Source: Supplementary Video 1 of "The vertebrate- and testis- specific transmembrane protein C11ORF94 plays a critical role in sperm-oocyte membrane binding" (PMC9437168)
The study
The authors delete 38 bp in exon 1 of C11orf94 (1700029I15Rik), which encodes a small predicted transmembrane protein, by CRISPR/Cas9 in C57BL/6 mice, and examine male reproduction in the knockouts.

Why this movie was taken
It belongs to the computer-aided sperm analysis (CASA). Sperm were released from the caudal epididymis into capacitation solution (90% human tubal fluid, 10% serum) at 37 °C for 5 min, put on counting slides and filmed through a microscope with a high-speed camera. Two panels side by side: left, C11orf94+/+ (wild type); right, C11orf94-/- (knockout). No fluorescent marker is described; the image is greyscale, and the right panel has a lighter background. No clock or scale bar is visible; frame interval and magnification are not stated.

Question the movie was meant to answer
How do sperm of the two genotypes move, and does their motility differ?

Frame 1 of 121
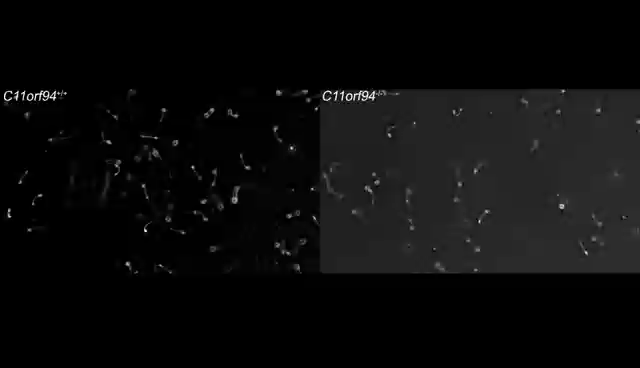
These are mature mouse sperm, released from the caudal epididymis, where they are stored almost immotile, into a warm fluid that activates swimming. Each has a compact head carrying the DNA and a long flagellum. Along its axoneme, dynein motors slide microtubule doublets using ATP; mitochondria wrapped around the midpiece and glycolysis in the principal piece supply it. Bicarbonate and calcium normally raise cAMP and drive the beat, while capacitation, which leads to hyperactivated swimming, takes much longer than the 5 min given here. So the comparison mainly tests basic activated motility: whether sperm lacking C11orf94 can still beat and make forward progress.

Both genotypes have released sperm with recognisable heads and attached tails, so the knockout still produces formed sperm. In the wild-type close-up, several cells show a head joined to a short rod, probably the midpiece, with the thinner principal piece mostly too faint to resolve. The spot at the far end of some rods could be a retained cytoplasmic droplet or a bend. Some tails are straight and others curved, but a still cannot separate a beating flagellum from a fixed bend. Fewer sperm lie in the knockout field, which could reflect dilution or sampling as easily as genotype. Motility is still undetermined.

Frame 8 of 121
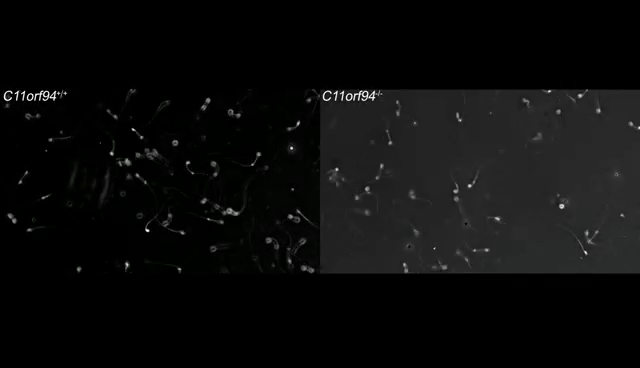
Sperm of both genotypes are beating, so losing C11orf94 has not abolished dynein-driven bending. In the wild type, one sperm in the close-up swims head-first while its midpiece swings from one curvature to the opposite, with the principal piece trailing; it and its upper neighbour each gain about one midpiece length. A third sperm throws larger bends and still advances by about three quarters of a midpiece length, so big bends do not by themselves cost it progress. Several wild-type cells hold still throughout, so the control also has an inactive fraction.

In the knockout, several flagella change shape repeatedly, and a few cells in the lower part of the field also shift by about one midpiece length. Its first two images are identical, so its motion is sampled over a slightly shorter time. One sperm near the lower edge keeps its head fixed and its long tail curved. Both beating and some displacement therefore survive the deletion; how well beating becomes progress needs longer tracks.

The spot stays where rod meets principal piece as the bend reverses, so a retained cytoplasmic droplet now seems likelier than a bend. Thin tails becoming visible reflects better image detail, not new structure.

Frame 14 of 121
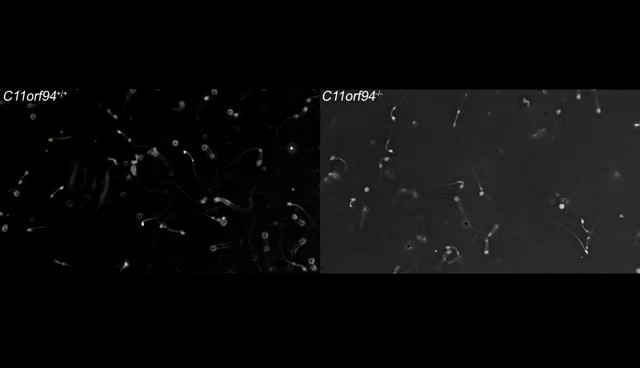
The wild-type sperm turn alternating bends into steady forward travel. The central cell's midpiece goes from strongly curved to nearly straight to the opposite curve, its head yawing from side to side while creeping forward by about one midpiece length. Head yaw is expected when a flagellum pushes sideways against the fluid. Its upper neighbour and the cell throwing large bends each gain about as much, so bends of different size yield similar travel here.

The knockout flagella also bend deeply: one near the left side passes from a tight curve to almost straight and shifts by about a midpiece length, so dynein sliding and its switching between sides still work. Near the top, another mainly reorients, with little travel. One of the central pair shifts by almost as much as the wild-type cells, so progression is not abolished. The sperm near the lower edge stays fixed and curved, suggesting an inactive or stuck cell, while two others tangle beside it and keep beating. A genotype difference remains unproven.

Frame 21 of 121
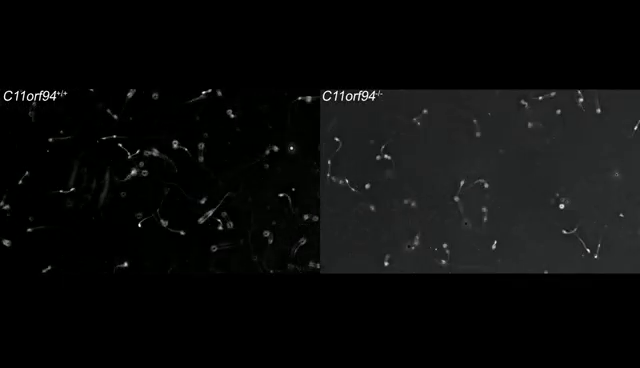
The sperm now separate beating from travel: a flagellum can bend strongly in either genotype without carrying its cell far. In the wild-type close-up, a sperm bends its midpiece and straightens it while its head creeps forward by a little less than a midpiece length, and one above it gains nearly one and a half. A second sweeps its midpiece through a wide arc and drifts in and out of focus, so its beat or path probably has a component in depth. Two cells below hold their heads nearly in place; one keeps its curve and the other only rocks slightly, so inactivity is not unique to the mutant.

The knockout's central pair swing and reorient with little net travel. Near the lower edge, however, the two sperm that had tangled beside the fixed, curved cell now part: one swims off with a head swing of nearly two midpiece lengths, the other heads the opposite way. A sperm near the upper left also appears to shift by nearly two midpiece lengths. Without C11orf94, then, at least some cells turn dynein-driven bending into thrust. Ranges overlap, so any defect may lie in the fraction, speed or directness of progressive cells, which these few tracks cannot settle.

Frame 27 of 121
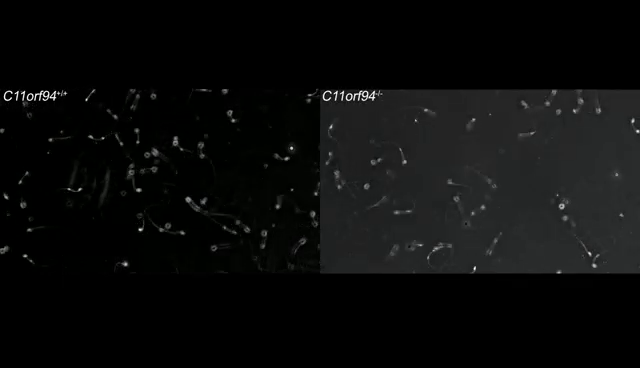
Wild-type sperm convert alternating bends into an efficient zigzag. In the close-up, the sperm at the lower right reorients its head back and forth as its midpiece curves, straightens and curves again, yet it advances well over one midpiece length. Dynein activity switching between sides of the axoneme probably drives each reversal. A neighbour in the crowded left group swings its head just as widely with little net travel.

A lower wild-type cell that had only been rocking now beats slowly. Its midpiece straightens and then curves the other way while its head moves little, as expected if the head is stuck to the glass. The companion beside it keeps its head in place, so a quiet spell can precede beating in one cell and persist in another.

Knockout flagella also keep bending, and the cell near the upper left probably gains about a midpiece length. The central pair and two sperm near the top still beat or turn nearly in place. Thrust is possible without C11orf94, but head attachment can mimic poor progression in either genotype, so still heads alone do not demonstrate a motor defect.

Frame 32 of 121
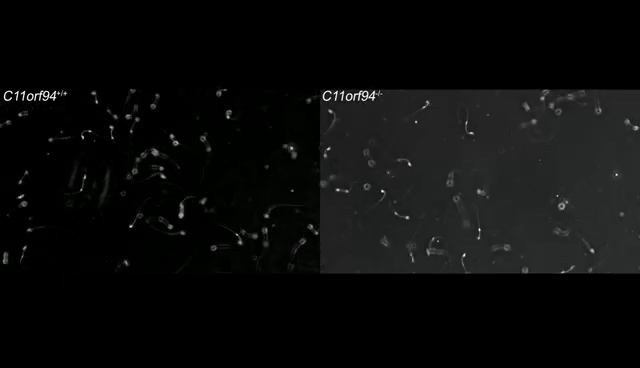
Wild-type sperm are steering as well as travelling. In the close-up, the sperm at the right swings its head downward within one step, pivoting near the rear of its midpiece; the midpiece then bends deeply and straightens again. Dynein sliding that is stronger on one side of the axoneme, or a roll of the cell about its long axis, probably turns it this way. Such large bends resemble hyperactivation, but one turn so early in incubation cannot establish it.

Another wild-type sperm, emerging from the crowded left group, keeps alternating its midpiece curvature and advances nearly two midpiece lengths. A companion in that group barely changes.

Several knockout sperm still bend and reorient: one near the top ends with its head turned downward, yet its head stays close to where it was, and two at the left also gain little ground. Such pivoting gives a slight lean toward weaker knockout progression. Against it, the sperm that swam away from the fixed, curved cell gains more than a midpiece length, its zigzag carrying it steadily away. Mutant beating therefore still yields thrust in some cells, and adhesion or sampling could explain the others.

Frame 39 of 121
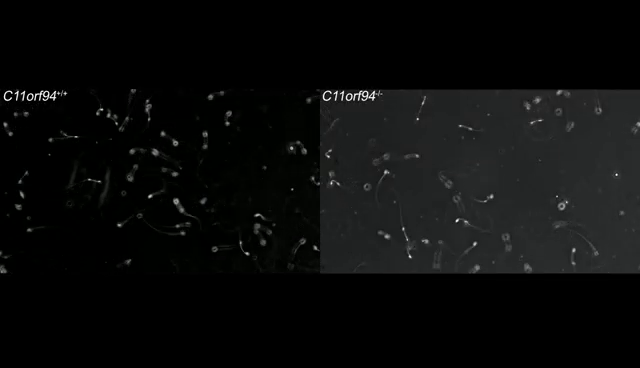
Wild-type sperm are now combining regular beating with turning. In the close-up, one beside the out-of-focus streaks reverses its midpiece from arched to straight to oppositely curved while its head creeps steadily forward, gaining about one midpiece length. Another, below the crowded group, advances a little farther as its head swings widely, then veers sideways. The sperm that turned downward earlier now turns back until its head points up, with little net gain. Uneven bending between the two sides of the axoneme probably drives this turn, and calcium is known to promote such asymmetry. Two neighbours mainly pivot or hold still.

Knockout flagella reorient strongly too: the sperm near the top swings to lie sideways almost in place. At the left, however, one appears to advance over a midpiece length, although another cell close by makes its identity uncertain. If the track is right, it weakens my lean toward poorer knockout progression: C11orf94 is not strictly required for thrust, and any deficit must be partial or affect only some cells.

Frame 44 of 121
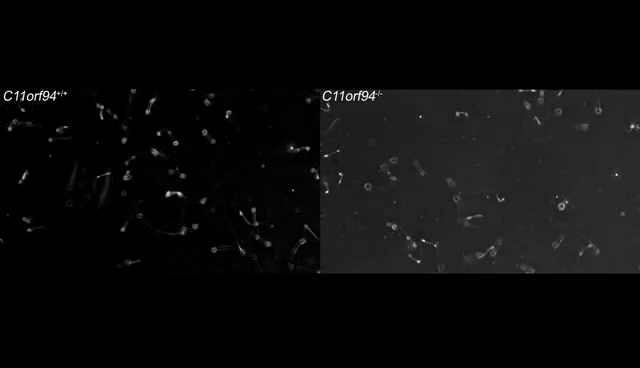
The wild-type sperm are thrusting and turning together. One below the crowded group heads down, swings its head back up within a step, and moves about one and a half midpiece lengths sideways to meet a neighbour. That neighbour straightens beside it; after they overlap, a strongly arched midpiece with its principal piece trailing downward appears there. This is probably the neighbour turning sharply, but the crossing makes its identity uncertain. Dynein sliding biased to one side of the axoneme, or contact between the cells, could cause such a turn. Nearby, a wild-type cell that has drawn clear of a motionless, defocused body swings its head and then arches, gaining only about a third of a midpiece length, so beating with little progress also occurs in the control.

The knockout sperm near the top swings from sideways to upright, then bends into a hook and an arch, almost in place. Two central flagella also change shape, with modest net gain. Bending remains vigorous without C11orf94, so energy supply and dynein activity are not lost; weaker conversion of beating into travel remains possible, though adhesion could produce the same pivoting.

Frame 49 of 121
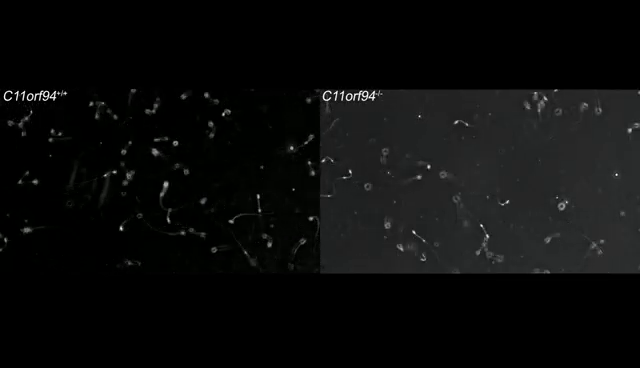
The two wild-type sperm that overlapped after their encounter now separate, so the contact did not lock them together. One keeps reversing its midpiece, from arched to oppositely curved, straight, arched and curved again, while its head hovers near one spot. It then pivots within a single step until the head points up and the principal piece sweeps behind in a wide arc. The reversals show dynein sliding switching sides of the axoneme; the final turn probably reflects sliding that dominates on one side, as in its earlier turn. Its partner heads downward and gains a little over one midpiece length, so it still makes thrust.

Without C11orf94, flagella bend as deeply: the sperm near the top passes through arch, upright, hook and arch again almost in place, and the central one also reshapes with little gain. Two dim cells at the left may have advanced about a midpiece length, but their identities are uncertain. Since one wild-type cell also beats hard with little travel, this interval adds little to the case for a genotype difference.

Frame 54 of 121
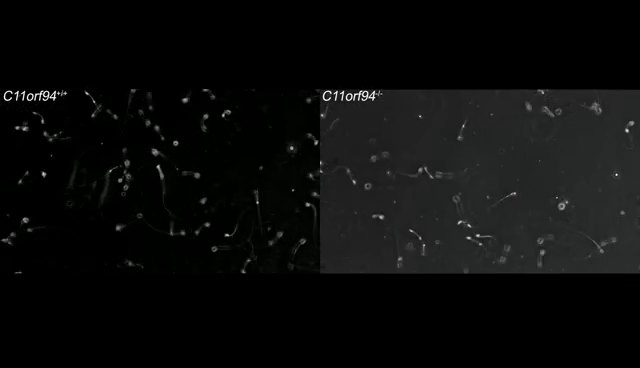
Wild-type sperm convert deep bends into forward thrust. In the close-up, the brightest sperm hooks its head sideways, appears briefly foreshortened as it tilts or rolls in depth, then uncurls until its midpiece is almost straight, ending roughly one and a half midpiece lengths farther along. Dynein sliding on one side of the axoneme probably makes the hook, and switching to the other side reverses it. A neighbour swings its midpiece from one curvature to the other and gains a little less than a midpiece length; another keeps its head fixed. All wild-type cells seem to pause together for one step because one image repeats, so the pause is not a stop in beating.

Knockout flagella still bend deeply and keep moving through that same step. The sperm near the top goes from arch to hook to nearly straight and back, but stays close to where it was. At the left edge, one probably advances about a midpiece length, and others in the lower part of the field gain about as much. Apart from the brightest wild-type cell, gains in the two genotypes are alike, so this interval does not favour a thrust defect.

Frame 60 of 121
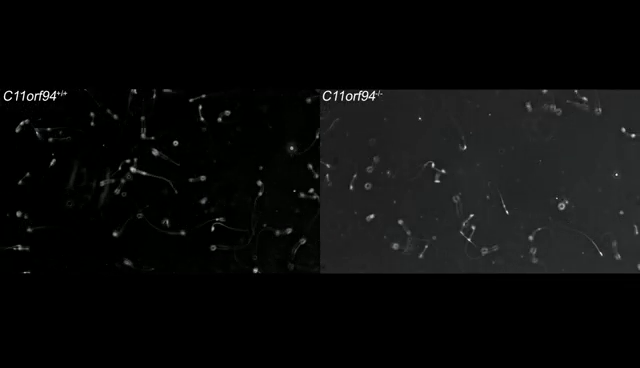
A wild-type sperm makes a sharp turn and then converts the new heading into travel. In the close-up, the brightest cell swings its head from pointing up to pointing sideways within one step; its midpiece arches, flips to the opposite curve and then straightens as the head advances nearly two midpiece lengths to the edge of the crowded group. Dynein sliding dominant on one side of the axoneme may turn it, or a roll about its long axis, which is known to change the course of mouse sperm abruptly [PMC4354980]; renewed switching restores thrust. A cell above also gains about a midpiece length while its midpiece swings, yet another beside the bright cell holds its head fixed.

In the knockout, a sperm right of the centre swings round from pointing up to pointing down, and its leading end shifts more than a midpiece length, mostly through turning. Two cells in the lower part of the field gain about a midpiece length each. The one near the top still hooks and unhooks in place, the central pair rebends with little gain, and the curved lower-edge cell stays inert. Mutant flagella therefore steer, bend and make thrust; the slight lean toward weaker progression rests on the few cells that pivot.

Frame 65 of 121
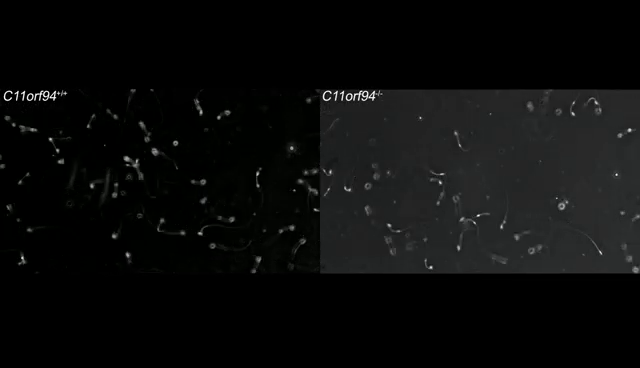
The wild-type sperm that had just thrust toward the crowded group now loses speed and heading there. Its midpiece swings upright and folds back, its principal piece sweeps into a hook, and it overlaps neighbours while its head shifts by about one midpiece length, partly backward and sideways. Dynein-driven bending evidently continues, but contact or brief sticking probably absorbs much of the thrust. To its left, a foreshortened sperm changes heading at nearly every step and traces a small loop, as expected if it is tilted in depth or beating asymmetrically. Another wild-type cell, still for most of the interval, pivots only at the last step, so a motionless spell does not mean a dead flagellum.

The knockout cell right of the centre bends both ways after its earlier turn and moves on downward by about a midpiece length. One of the upper central pair probably gains nearly one and a half, though crossing tails blur its identity. These runs weaken my lean toward poorer knockout progression: without C11orf94, some flagella still generate thrust, while the cell near the top keeps pivoting in place.

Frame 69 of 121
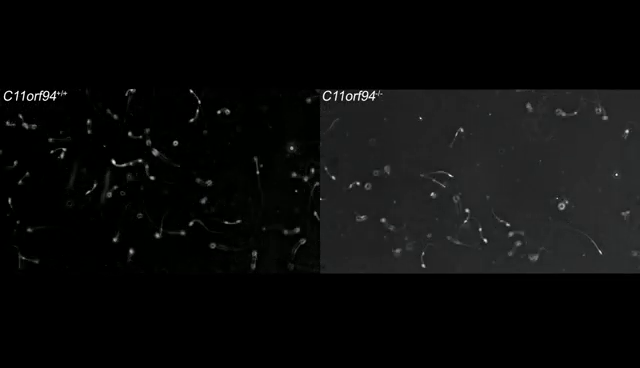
The two wild-type sperm that had overlapped in the crowded group now separate in roughly opposite directions, so their contact was temporary rather than a lasting attachment. They first line up almost side by side. One then arches deeply and unbends into a long shallow curve, its head about a midpiece length farther out, while the other swings round and heads away. Reversal of dynein sliding between sides of the axoneme probably drives this unbending and pulls the cells apart. Below them, the foreshortened sperm turns and gains about half a midpiece length, whereas its neighbour mainly pivots.

Knockout flagella also reverse their bends. The cell right of the centre swings its tail from one side to the other but makes no clear net advance, so its earlier run has stalled. One central sperm probably turns from sideways to downward, moving about a midpiece length, though crossing tails blur its identity; the cell near the top still pivots in place. Mutant thrust looks intermittent, but wild-type cells stall too, so a deficit remains only a lean.

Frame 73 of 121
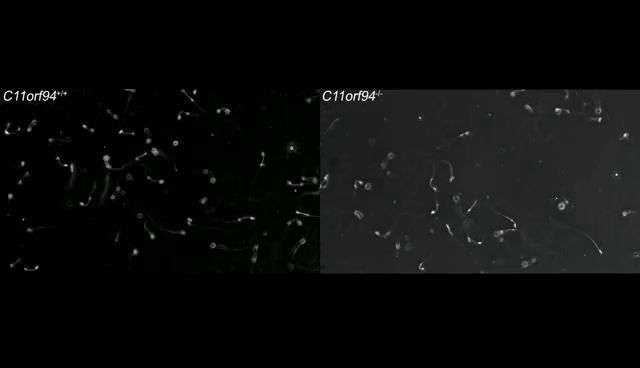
The wild-type sperm in the crowded group use a large bend and its reversal to swim, but only part of the motion becomes travel. The brightest arches deeply, straightens with its principal piece trailing, then hooks its midpiece the other way, gaining only about half a midpiece length. Active dynein probably switches sides of the axoneme at each reversal. Above it, another sperm yaws side to side and advances by less than a midpiece length; a third swings from pointing down to pointing sideways.

A clear knockout run comes from the central group. After their tails cross, one sperm separates and its head moves downward by more than a midpiece length, swinging sideways as it goes, though the crossing leaves its identity slightly uncertain. That zigzag resembles wild-type progression, so without C11orf94 a flagellum can still convert alternating bends into thrust. Its partner arches and drifts the other way, the cell near the top mainly pivots, and the long curved cell near the lower edge stays inert. This weakens my lean toward a general thrust defect; a smaller progressive fraction or less direct paths remain possible.

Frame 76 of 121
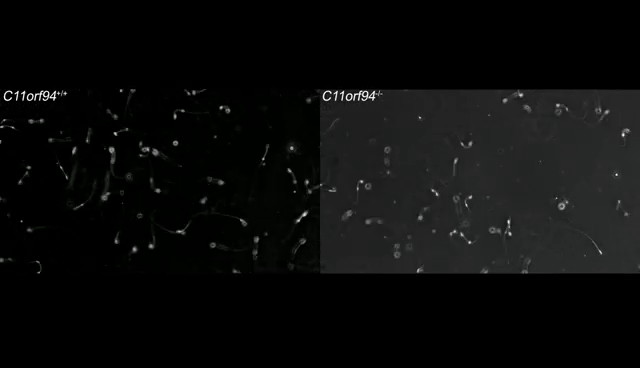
Wild-type sperm keep turning alternating bends into modest travel. In the crowded group, the brightest cell unhooks its midpiece, curves it to one side and straightens it again. Its head advances about two-thirds of a midpiece length, mostly in the first step, so thrust probably peaks as the deep bend unwinds. A neighbour below holds a curve, then straightens and pushes its head forward by nearly as much, while a third yaws as it gains a similar distance. These uneven steps fit dynein activity switching sides of the axoneme.

Among the knockout sperm, one of the upper central pair probably swings its head from downward to sideways and back to a slant, moving about a midpiece length, although overlapping tails leave its track uncertain. The cell near the top passes from straight to hooked to a deep U with little gain, and the long curved cell stays inert. With similar short gains in both genotypes, this interval does not strengthen the case for a thrust defect; any difference may lie in how many cells progress.

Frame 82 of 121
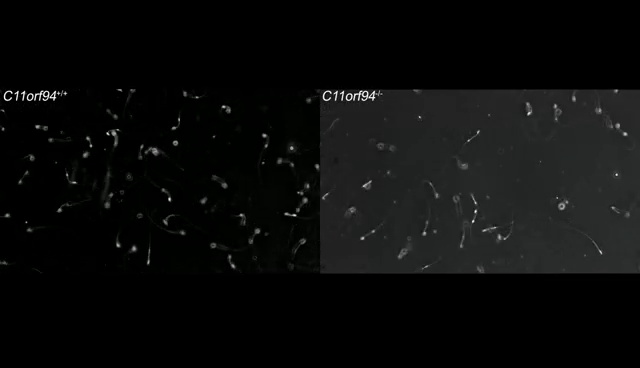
A wild-type sperm converts side-to-side yaw into net progress. The sperm in the crowded group first arches so that its head faces sideways. It then straightens and swings its head left and right at nearly every step, gaining about one midpiece length head-first, mostly in the second half, and ends overlapping a neighbour. The lateral thrusts of alternating bends probably cancel while their forward parts add up, and the principal piece flipping behind fits waves travelling down the axoneme. That neighbour bends one way, flattens and arches the other way with little travel. Below, another wild-type sperm straightens, rebends and gains almost a midpiece length, while a cell beside the out-of-focus streak pivots in place.

Among the knockouts, one sperm left of the centre turns from sideways to slanted and appears to shift by more than half a midpiece length, and a neighbour probably moves downward by about one, though crowding blurs both tracks. The upper central pair mainly reorients, and the long curved cell stays inert. Mutant thrust again reaches the modest wild-type range, so these tracks still do not show a general defect.

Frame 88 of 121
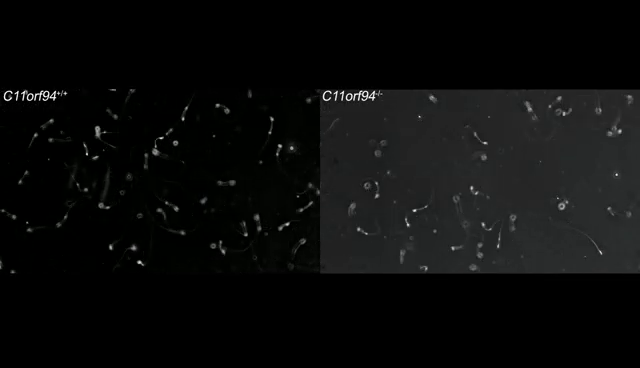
Overlapping wild-type sperm need not trap each other. In the crowded group, one sperm emerges from behind its neighbour, whose head stays put. It creeps out at first, then extends by about a midpiece length over the last steps and finishes in a deep arch. It looks sharper than the neighbour, so it probably passes at a different depth. Below, another wild-type sperm curves its midpiece, hooks it the other way and straightens, gaining nearly a midpiece length, as expected if dynein activity switches sides of the axoneme. The cell beside the out-of-focus streak swings its tail around an almost stationary head. An upper pair crosses, closes briefly into a loop and moves on together by more than a midpiece length, so contact need not stop travel.

Knockout sperm crossing near the centre also disentangle, and one of those left of the centre swims downward by more than a midpiece length. Below the centre, one hooks and unhooks almost in place; the cell above reverses its slant with little gain, and the long curved one stays inert. Beating remains vigorous without C11orf94, and the best knockout thrust here matches the wild type, so this interval adds nothing to the case for weaker mutant progression.

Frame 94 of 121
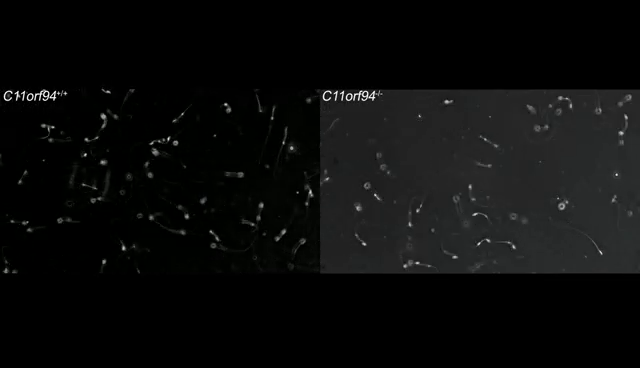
The wild-type sperm that had just emerged from the crowded group now meets another and stalls. The two lie alongside, cross, curve into a closed loop and unwind into a wavy overlap, with little net travel. Both stay sharp, so they probably share a depth and touch; their dyneins keep bending the axonemes while contact or opposed thrust costs them progress. To their left, a sperm swings its head from side to side and gains about one midpiece length, its principal piece hooking and straightening behind it. The lower right cell gains nearly as much, while the one beside the out-of-focus streak mainly pivots.

Knockout flagella also keep reversing: the upper central pair straighten, hook and straighten almost in place, and a sperm left of the centre rebends with little gain. In the lower central group one probably advances by a little under a midpiece length, though crossing tails blur its track. The long curved cell remains inert. The lean toward weaker knockout progression stays mild, because contact stalls wild-type cells too.

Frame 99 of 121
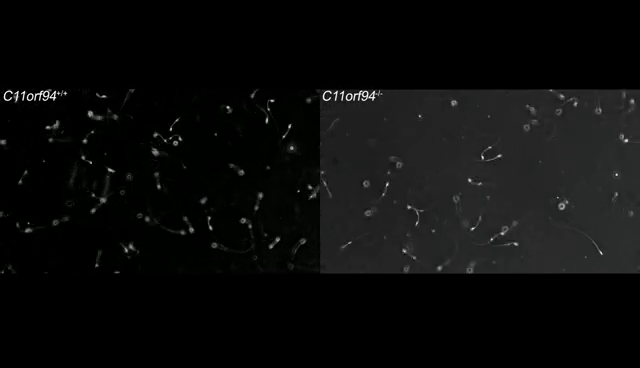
Contact still costs the wild-type sperm their progress: the pair that wound together in the crowded group keeps beating but stays put. Their joined shape flips from trough to arch, straightens, then crosses and opens into two arches, so dyneins are still bending the axonemes while opposed thrust or sticking probably cancels travel. Just below, a freer wild-type sperm hooks its midpiece, straightens it, hooks it the other way and straightens again, moving steadily head-first by about a midpiece length. Well to the right, another completes an almost straight run of about six midpiece lengths since frame 62, showing how far alternating bends can carry a cell that meets nothing.

The upper knockout pair behaves much like the entangled wild-type pair: one sperm closes on the other, they cross, and they end in an open V with little travel. At the lower left, a knockout sperm swings its midpiece back and forth and probably shifts about a midpiece length; the long curved cell remains inert. Contact therefore stalls both genotypes and short gains look alike. What the knockout field has not shown is a run as long and straight as that wild-type one, which points to less direct paths rather than failed thrust.

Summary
Mouse sperm swim by bending the flagellum: dynein motors slide axonemal microtubules, and alternating activity between sides probably produces the reversals seen here. With no clock, I date events by frame number; sperm are shown only to frame 99. Both genotypes beat from the first frames, and the head and midpiece swing back and forth in roughly six frames in each. Wild-type sperm zigzagged forward in frames 21-27, turned sharply around frames 32, 44 and 60, and often regained a heading; one ran almost straight for about six midpiece lengths (frames 62-98). Knockout flagella reversed just as deeply. One sperm swam nearly four midpiece lengths (frames 3-31) and others gained one or more (frames 60-65, 69-73, 82-88). A knockout cell near the top, which can be followed nearly throughout, mostly pivoted and drifted. The long curved knockout sperm crept about a midpiece length between frames 16 and 56, then stayed put. Contact slowed cells in both genotypes.

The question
Both genotypes contain beating, turning, progressing and inactive sperm, so C11orf94 is not required for bending or thrust. Among beating cells that could be tracked, speed along the beat-averaged path was the same, about a tenth of a midpiece length per frame. Wild-type paths were straighter: over 18 frames the median ratio of net to path distance was 0.80 in 41 tracks, against 0.59 in 31 knockout tracks. This is one field per genotype, tracks are not independent, and contact, contrast or sticking could bend paths, so I do not read it as a motor defect. Two other studies of knockout mice found normal sperm motility despite severe subfertility or infertility [PMC9974436, PMC9374335], and the protein was found in early round spermatids but not mature sperm [PMC9974436]. In the paper's other video, knockout sperm crowd around eggs, which also fits a fault after swimming. CASA counts from several animals must decide whether straightness differs.

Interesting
Sharp turns and deep hooks appear in both genotypes after only 5 min in capacitation solution (frames 32, 44, 54, 60). They could reflect calcium-dependent asymmetry or contact, but mouse sperm also change course abruptly when they roll, independently of cAMP or calcium signalling [PMC4354980]; the brief foreshortening in frames 49-54 fits that. I am confident of the turns but not their cause. Flagellar tracing with a CatSper blocker, in a deeper chamber, would test this.

A bright spot often marks the junction of midpiece and principal piece, staying there as the bend reverses (frame 8). It may be a retained cytoplasmic droplet, implying incomplete epididymal maturation or ordinary carry-over. I am moderately sure of its position and less sure of its identity. High-resolution phase contrast and electron microscopy, with counts by genotype and epididymal region, would identify it.

Sperm stall on contact yet often separate (frames 44-49, 65-69), and one wild-type pair moved on together (frames 82-88). This suggests weak, reversible attachment, as described for free-swimming mouse sperm [PMC4354980], or opposed thrust. I am fairly sure contacts are brief, but depth overlap may mimic some. Varying sperm density and serum, with three-dimensional tracking, would distinguish these.

